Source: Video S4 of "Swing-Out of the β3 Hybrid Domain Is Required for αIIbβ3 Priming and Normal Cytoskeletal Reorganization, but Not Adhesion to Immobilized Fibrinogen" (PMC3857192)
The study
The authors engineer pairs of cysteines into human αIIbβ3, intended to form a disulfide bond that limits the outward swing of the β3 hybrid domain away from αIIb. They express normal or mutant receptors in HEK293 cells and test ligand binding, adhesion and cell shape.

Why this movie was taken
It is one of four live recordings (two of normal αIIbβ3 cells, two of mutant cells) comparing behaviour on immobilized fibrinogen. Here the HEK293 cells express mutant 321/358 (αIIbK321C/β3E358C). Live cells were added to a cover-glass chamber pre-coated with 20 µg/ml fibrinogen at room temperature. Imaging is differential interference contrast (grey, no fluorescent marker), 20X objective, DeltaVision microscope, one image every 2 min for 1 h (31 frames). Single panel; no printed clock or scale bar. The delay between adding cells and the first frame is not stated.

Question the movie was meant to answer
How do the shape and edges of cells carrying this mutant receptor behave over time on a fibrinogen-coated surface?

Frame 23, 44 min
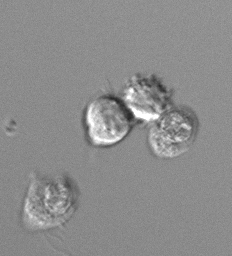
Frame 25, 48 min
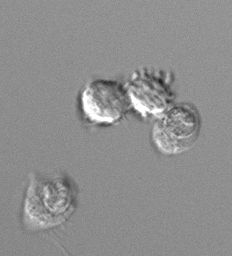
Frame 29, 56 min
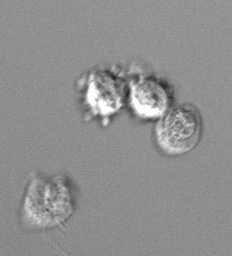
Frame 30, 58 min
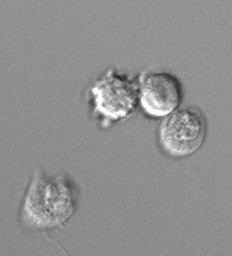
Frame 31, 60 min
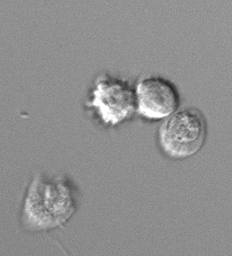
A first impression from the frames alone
The cell body looks smaller while large pale protrusions stand beside it, then looks larger as they disappear. Seen: after its strongest ridging at 50 min, the upper cell looks smaller at 54-56 min while blurred, rounded protrusions appear near the contact. At 58 min the body is a larger, smooth sphere and only a small nub remains. Inference: cytoplasm and membrane may have been pushed temporarily into big blebs, then drawn back in, which would make this the closing step of the roughening episode. Shedding of a vesicle, or protrusions belonging to the left cell, are alternatives. Defocus may exaggerate the size change.

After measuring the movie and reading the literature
Rough cell smooths after lobes; shrinkage not confirmed
One round cell roughens, has large pale lobes beside it for about four minutes and then becomes smooth, but its body does not measurably shrink and refill; one cell in the other mutant movie shows a similar surface sequence twice, while several neighbours that also roughen do not.

The tests that would show cytoplasm being pushed out and drawn back (3-D volume, membrane and actin labels) cannot be run here, and the size measurement that can be run does not show a lasting dip. The lobes and the smoothing are real; the shrinking and refilling are not confirmed.

The upper cell is ridged from 42 to 56 min. At 54 and 56 min pale blurred lobes stand above its contact with the left cell: outside signal rises from 209 to 392 and 368 px, then falls to 186 and 72. In the last two frames its texture returns to the starting level (8.1 and 7.6, against 10.2-11.7 while ridged).

Fitted radius is 19.75 and 20.5 px with lobes present, 21.0 and 19.75 px after; 48 min, before the large lobes, also gives 19.75. Rim-to-rim distance with lobes equals the smooth baseline at 38-40 min. Against my reading, that distance rises 8% at 58 min, as the first reader saw, but it falls back at 60 min. Imposed size changes show that the fit sees 10% well, 5% usually and 3% unreliably, so a small transfer is not excluded. Focus or the stationary cell's state also changed at 56 min.

The other mutant movie has one cell that twice goes from rough to lobed to smooth. The first of these episodes includes a brief drop in size within the spread of its smooth frames; the second has no drop. There the second lobe outlasts smoothing, so lobe withdrawal is not a necessary closing step. In total 2 of about 6 roughened mutant cells show the sequence; S3's left cell stays rough for 28 frames and others are followed too briefly. Normal-receptor cells do not show it in the frames inspected, but most spread, so they are not a fair control.

I favour rearrangement of surface ridges into a large lobe on some rounded cells, with little body-size change. Ownership is unresolved: lobe centroids are nearly equidistant from both cells. Fold supply, withdrawal and the integrin's role are untested.

The paper reports repeated radial membrane extension in mutant cells, and Fig S6 shows actin-lined pouches and loops, but not this order. Storage of surface in folds and blebs on rounded cells at roughly constant volume is known. What is left is a small descriptive addition, and an older unread paper may already contain it.

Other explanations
1. Lobes belong to, or are shared with, the left cell (about 30%). For: they lie above the gap; lobe centroids are nearly equidistant, 33.6 and 31.9 px from the upper cell's centre against 37.5 and 36.1 px from the left cell's, and the measuring sector was drawn around the upper cell, which biases this; the left cell carries rounded knobs. Against: the 58-min nub touches the upper cell, and the upper cell is the one that smooths as they vanish. The S3 lobes are attached to the smoothing cell.
2. Shed vesicle or passing debris (about 10%). For: debris drifts through these movies, and the lobe changes shape between frames. Against: beside the cell in two consecutive frames; attached lobes in S3.
3. Focus or rotation alone (about 5% for lobes and smoothing; a likely contributor to the apparent size change). For: stationary-cell texture drops at 56 min; the upper cell's centre moves 10 px between 56 and 58 min. Against: its rim is crisp while ridges are absent, and the left cell in the same field is still knobbly by eye.
4. Injury or death-related blebbing: low, not excluded without a viability marker; the upper cell regains a smooth outline of its original size.

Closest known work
Nearest opened: PMC4807848 (Kapustina 2016, passages). Same: rounded cells (CHO) store excess surface in folds and bleb-like protrusions, volume approximately conserved, rapid shape changes of non-spread cells attributed to folding and unfolding. Differs: detachment and modelling; no integrin mutant, and the passages read do not show rough-to-lobe-to-smooth order in one cell. Left as new: only that order in 2 mutant-expressing HEK293 cells. PMC4632591 (Woolley 2015, opened): bleb-retraction model that assumes constant volume and predicts wrinkling when cortex retracts faster than membrane shrinks; theory. PMC3542801 (Kapustina 2013, cited as periodically protruding cells; not available) may already show the sequence, unread. PMC2064524 (Charras 2006; not available). Abstracts only: PMC3376739 (RhoB loss, rounded ruffling cells), PMC4275901 (rounded 3T3 cells deformed by cortical myosin).

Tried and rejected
Watershed areas: touching cells merged, unusable. First disc-fit script returned nothing; the template version worked. Bright-side area shows no dip (722 and 717 px at 54-56 min, 575 and 616 afterwards), but it measures lit DIC surface, not size. S3 protrusion counts include neighbours, so S3 lobes rest on the frames. Lobe-to-cell distances in my first draft (32 and 40 px) were wrong and are replaced by a check. Left-cell texture was dropped as evidence of roughness. Two older papers were not available.

